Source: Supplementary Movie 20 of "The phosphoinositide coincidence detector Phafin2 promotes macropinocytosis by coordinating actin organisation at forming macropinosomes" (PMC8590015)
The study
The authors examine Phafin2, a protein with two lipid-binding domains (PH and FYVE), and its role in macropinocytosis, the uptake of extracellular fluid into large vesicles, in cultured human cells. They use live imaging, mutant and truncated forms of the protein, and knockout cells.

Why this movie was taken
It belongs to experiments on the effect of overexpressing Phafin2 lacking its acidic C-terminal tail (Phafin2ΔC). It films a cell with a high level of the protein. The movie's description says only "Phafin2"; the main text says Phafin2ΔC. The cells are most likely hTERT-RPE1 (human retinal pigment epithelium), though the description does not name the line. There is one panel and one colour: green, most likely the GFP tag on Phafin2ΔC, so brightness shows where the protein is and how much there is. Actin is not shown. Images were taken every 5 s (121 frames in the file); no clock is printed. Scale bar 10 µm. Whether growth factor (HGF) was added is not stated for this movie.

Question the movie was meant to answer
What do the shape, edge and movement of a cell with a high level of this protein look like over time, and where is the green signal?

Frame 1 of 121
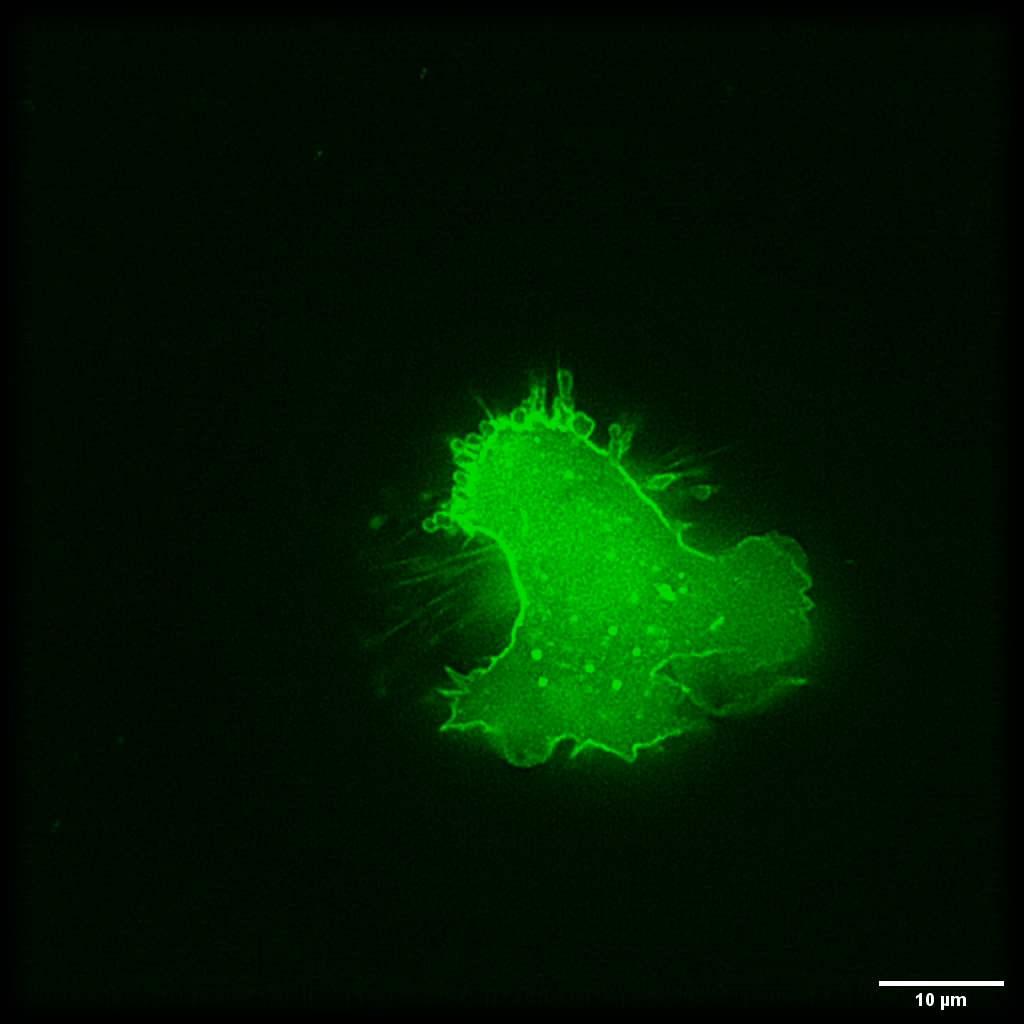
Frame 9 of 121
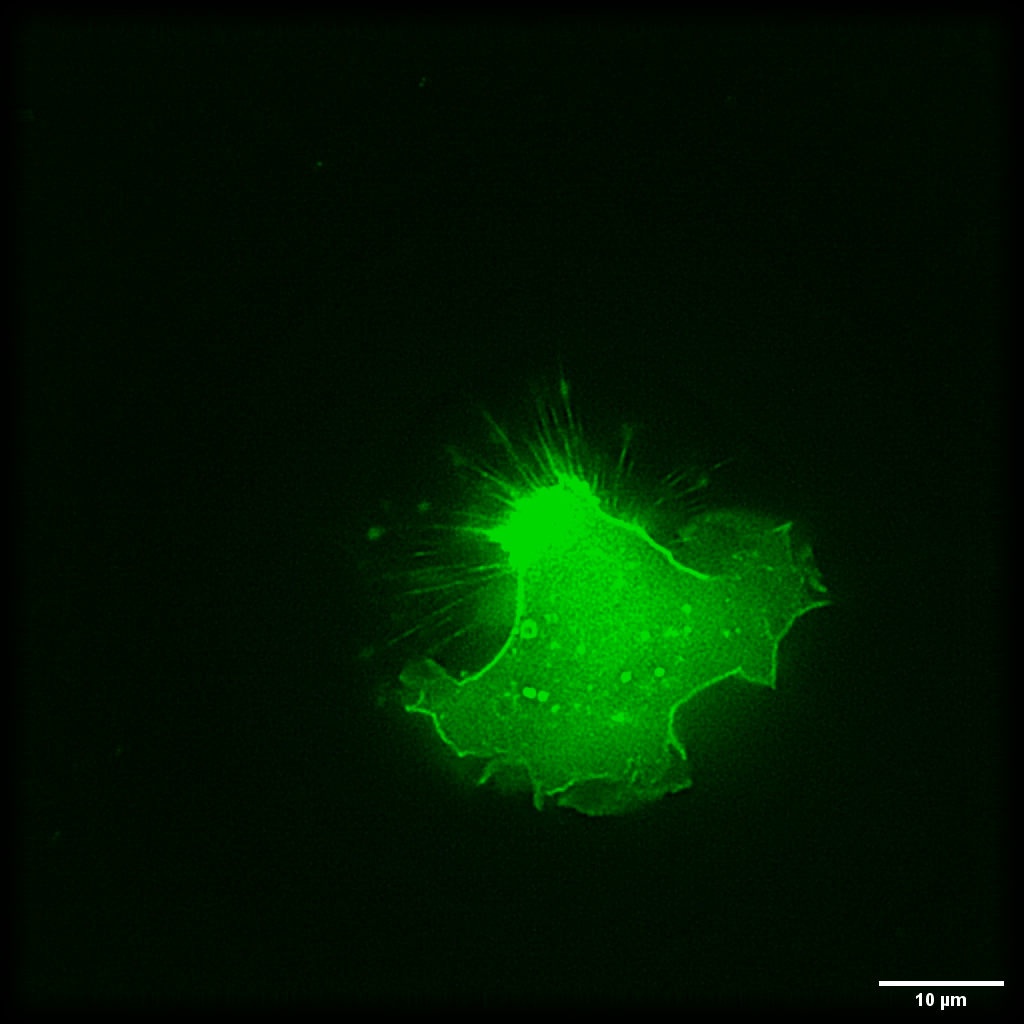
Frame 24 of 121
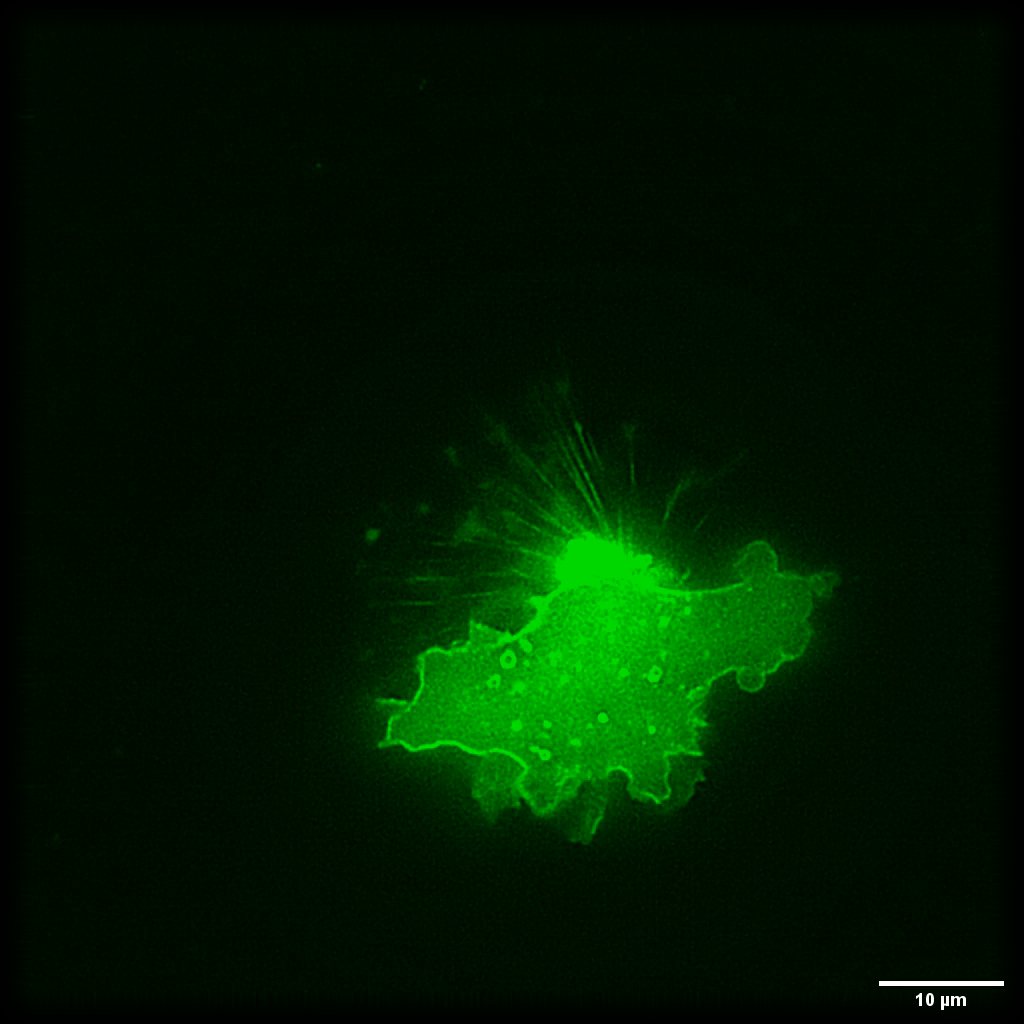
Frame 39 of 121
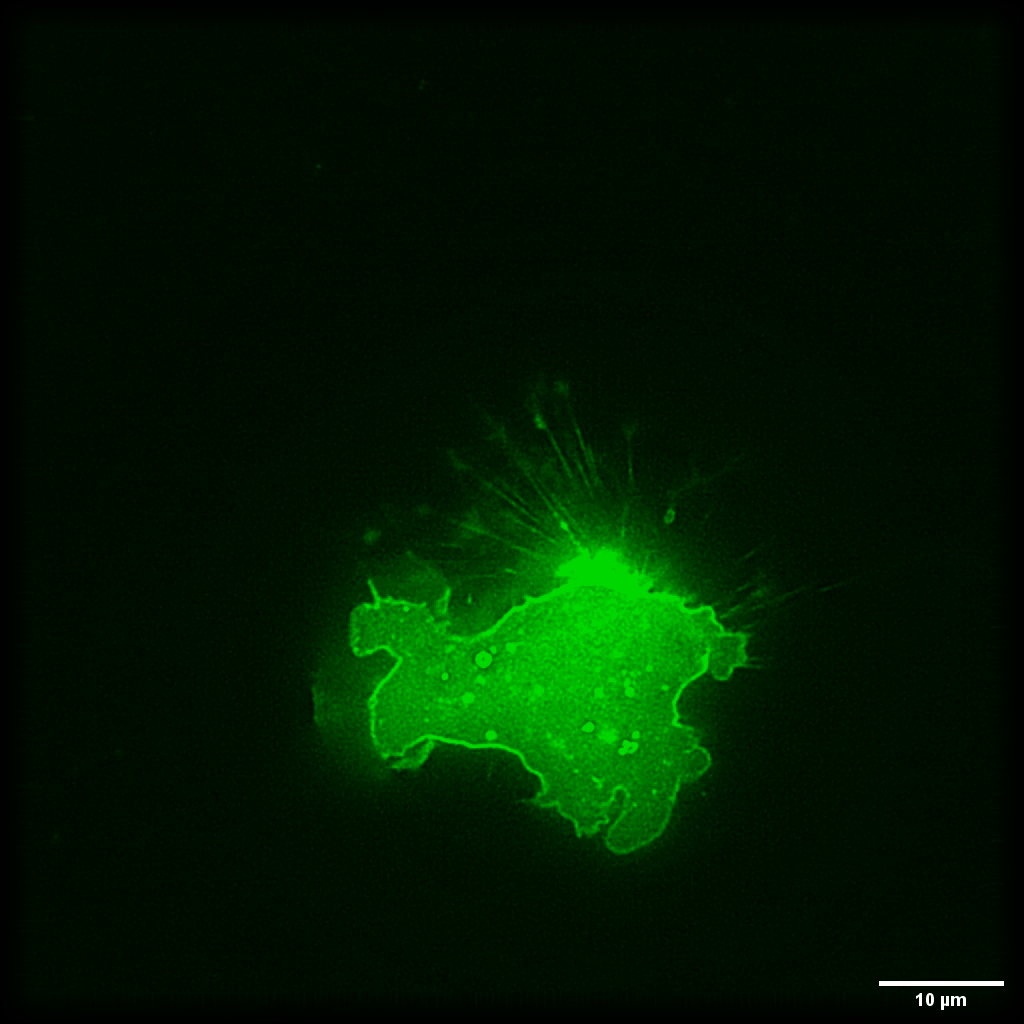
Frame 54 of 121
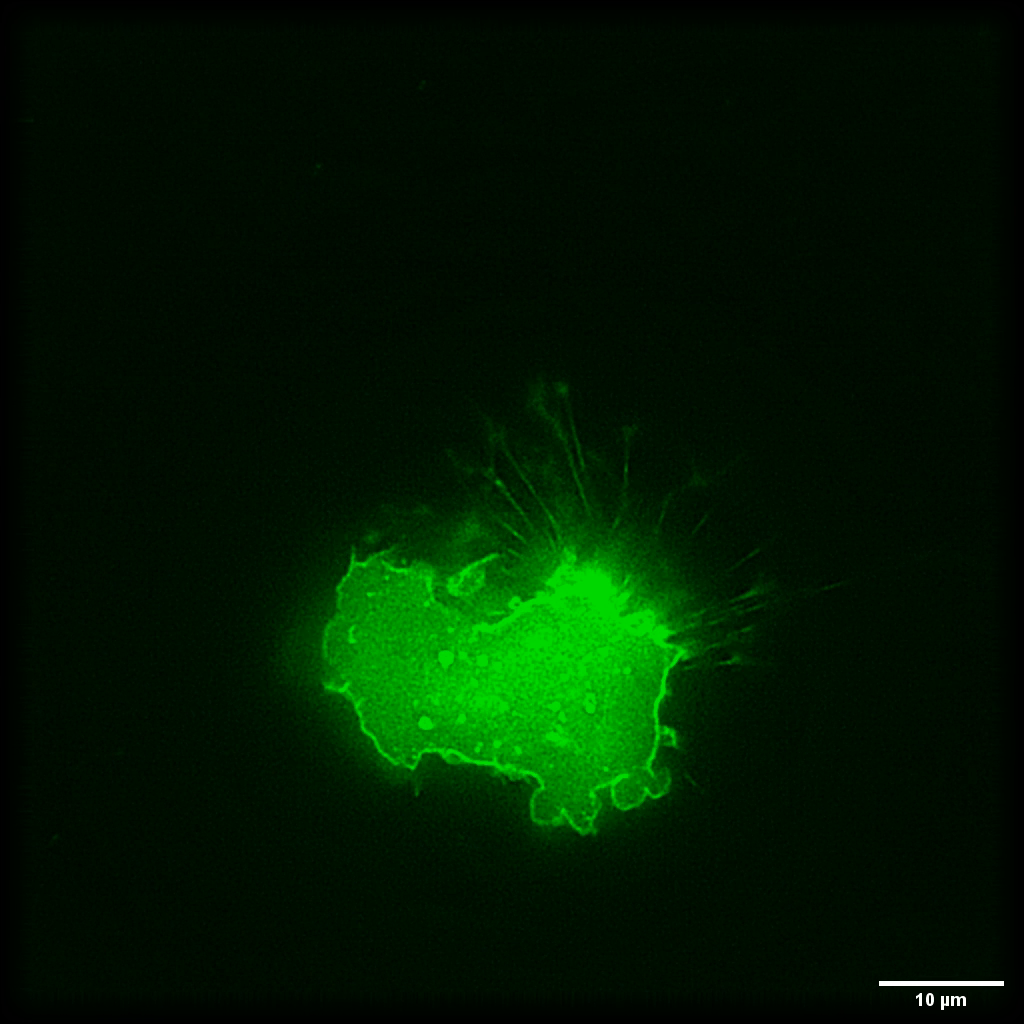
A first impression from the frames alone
The retracting side and the leading side both travel round the cell in the same rotational sense. Seen in frames: retraction with fibres left behind occurs first at the original rear (about frames 1-9), then at the adjacent side lobe (about 24-42), then at the corner between that lobe and the old front (about 59-73), and finally toward the next flank (about 84-99). Over the same period the protruding side passes from the old front to the neighbouring spreading lobe (about 35-59) and then further round (about 76-97). The notes describe these as separate turns. Together they look like a front-rear axis that rotates steadily until the late reversal. Inference: contraction or adhesion release may spread laterally along the cortex, each collapsed sector destabilising its neighbour, rather than the cell choosing directions at random. One rotation in one cell could be chance.

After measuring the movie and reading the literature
A blebbing cell's front and back turn stepwise
In one cell, the shrinking side and the opposite growing side both shifted clockwise over about six minutes, unevenly and with a long pause; the cell then lost direction and set off almost the opposite way, so this may be no more than a curved path.

What cannot be settled comes first. This is one cell with one turning episode. Whether the shared sense of turning exceeds chance needs many cells, and the cause needs a contraction or adhesion marker that was not imaged. A test of whether the rear turns before the front was run twice. The first pass favoured the rear by about 20 s; the rerun gave lags from 0 to the edge of the search range, and none in the second turn in most settings. I withdraw that claim.

What is seen: between frames 1 and 76 the cell's heading turns about 140° clockwise, at both segmentation thresholds. The losing side goes from the top, to the right lobe, to the lower right; the gaining side goes from the bottom, to the left, to the upper left. They are nearly opposite throughout, so they are largely one fact, a curved path. A fixed origin keeps the order, and the interior turns only 11°, so the cell does not spin as a body.

The rotation is not steady. Retraction stays near the right-hand lobe from about frame 25 to 55, and that lobe draws in from its blebbing tip, leaving fibres. It is not a clean jump either: the margin between the old rear and the lobe moved in at frames 13-16, rested to frame 31, then moved again. The lower-right patch is weaker, and missed in 6 of 12 settings.

The claimed last stage, frames 76-99, is not confirmed. Protrusion goes back, advances, then jumps to the lower left; polarity falls, and the next retractions are on the left. The cell then nearly reverses.

Chance is not excluded: sign-flipped blocks of turning give p from 0.03 to 0.25. In 5 other movies there is no clear second coupled turn. Two show retraction at one site after another, both in the opposite sense, and movie 19 returns to its first site.

The paper reports retraction, blebbing and amoeboid-like migration, and scores cells as retracting or not; Fig. 7 and Supplementary Fig. S6 show no direction or order. The nearest paper opened describes rear-driven migration in Dictyostelium. My reading, about 0.55 likely, is that attached lobes of a weakly polarised, contractile cell are pulled in one after another, and that the path happened to curve. Sideways spread of contraction stays possible, about 0.15.

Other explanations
1) Contraction spreads sideways along the cortex, each sector destabilising the next (first reader). For: 140° with one sense; the 30-60° margin moved in at f13-16, between the top and the right lobe. Against: that margin then rests at f19-31 while the lobe starts to collapse; 30-frame dwell; stall after f76; gaps of 90-140° and the opposite sense in movies 19 and 22. No contractility marker, so not excluded. About 0.15.
2) Front-led turning: protrusion slides round and the rear follows. For: continuous protrusion band; lag 0 or -2 frames in turn 2 in three of four settings. Against: retraction direction changes before protrusion near f25. Lag test undecided. About 0.2.
3) Chance sense among independent retractions. Overlaps with the best explanation: it concerns only why the sense is shared. For: p up to 0.25; other movies go the other way; this cell reverses. Against: p 0.03-0.06 at the shortest blocks. About 0.6 as the reason for the shared sense.
4) Rigid rotation of cell or stage. Against: 11° with passed control. About 0.02.
5) Segmentation or moving-centre artefact. For: rear outline includes haze; late frames are poor. Against: same heading at two thresholds, same order from a fixed origin. About 0.05 for the main turn.

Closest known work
PMC5863766 (opened), the nearest: Dictyostelium leaving a repellent breaks symmetry by myosin-driven rear retraction, and the front protrudes later. Same: motility organised by retraction. Different: imposed cue, first polarisation; and the rear-first order could not be established in this movie.
PMC7380942 (opened): RhoGTPase waves from front to rear precede rear retraction. Different: front-to-back, not round the cell, in the passages read.
PMC3305346 (opened): shape waves from front to back on roughly alternating sides. Different: alternating, not one sense.
PMC4328143 (abstract; text search for turning words empty): contractility fluctuations trigger stable-bleb motility. Different: persistent shape.
PMC8590015 (source, opened).
What is left as new: only the description that one Phafin2ΔC cell's axis turned about 140° clockwise in uneven steps. Searches for circus movements, rotating protrusion and peripheral contraction waves gave no match but much off-topic material, so absence in print is not shown.

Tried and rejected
Rear leads front: first pass +4 frames; not stable across thresholds, windows and turns, withdrawn. Clean jump over a still margin: the margin moved at f13-16 and f34-37, narrowed to 'uneven'. Rigid rotation: 11°. Fixed origin: order survives. Bright cap as an independent rear marker: its 142° turn is partly the centroid passing it, rejected. Lag-roll correlation: clockwise peak at every lag for f1-80, but mirror correlation 0.26-0.27 at short lags, so weak; f81-115 has no stable drift. Protrusion in movies 19 and 22: not used, since the mask cuts the right edge in 19 and the dark-to-light switch upsets 22.

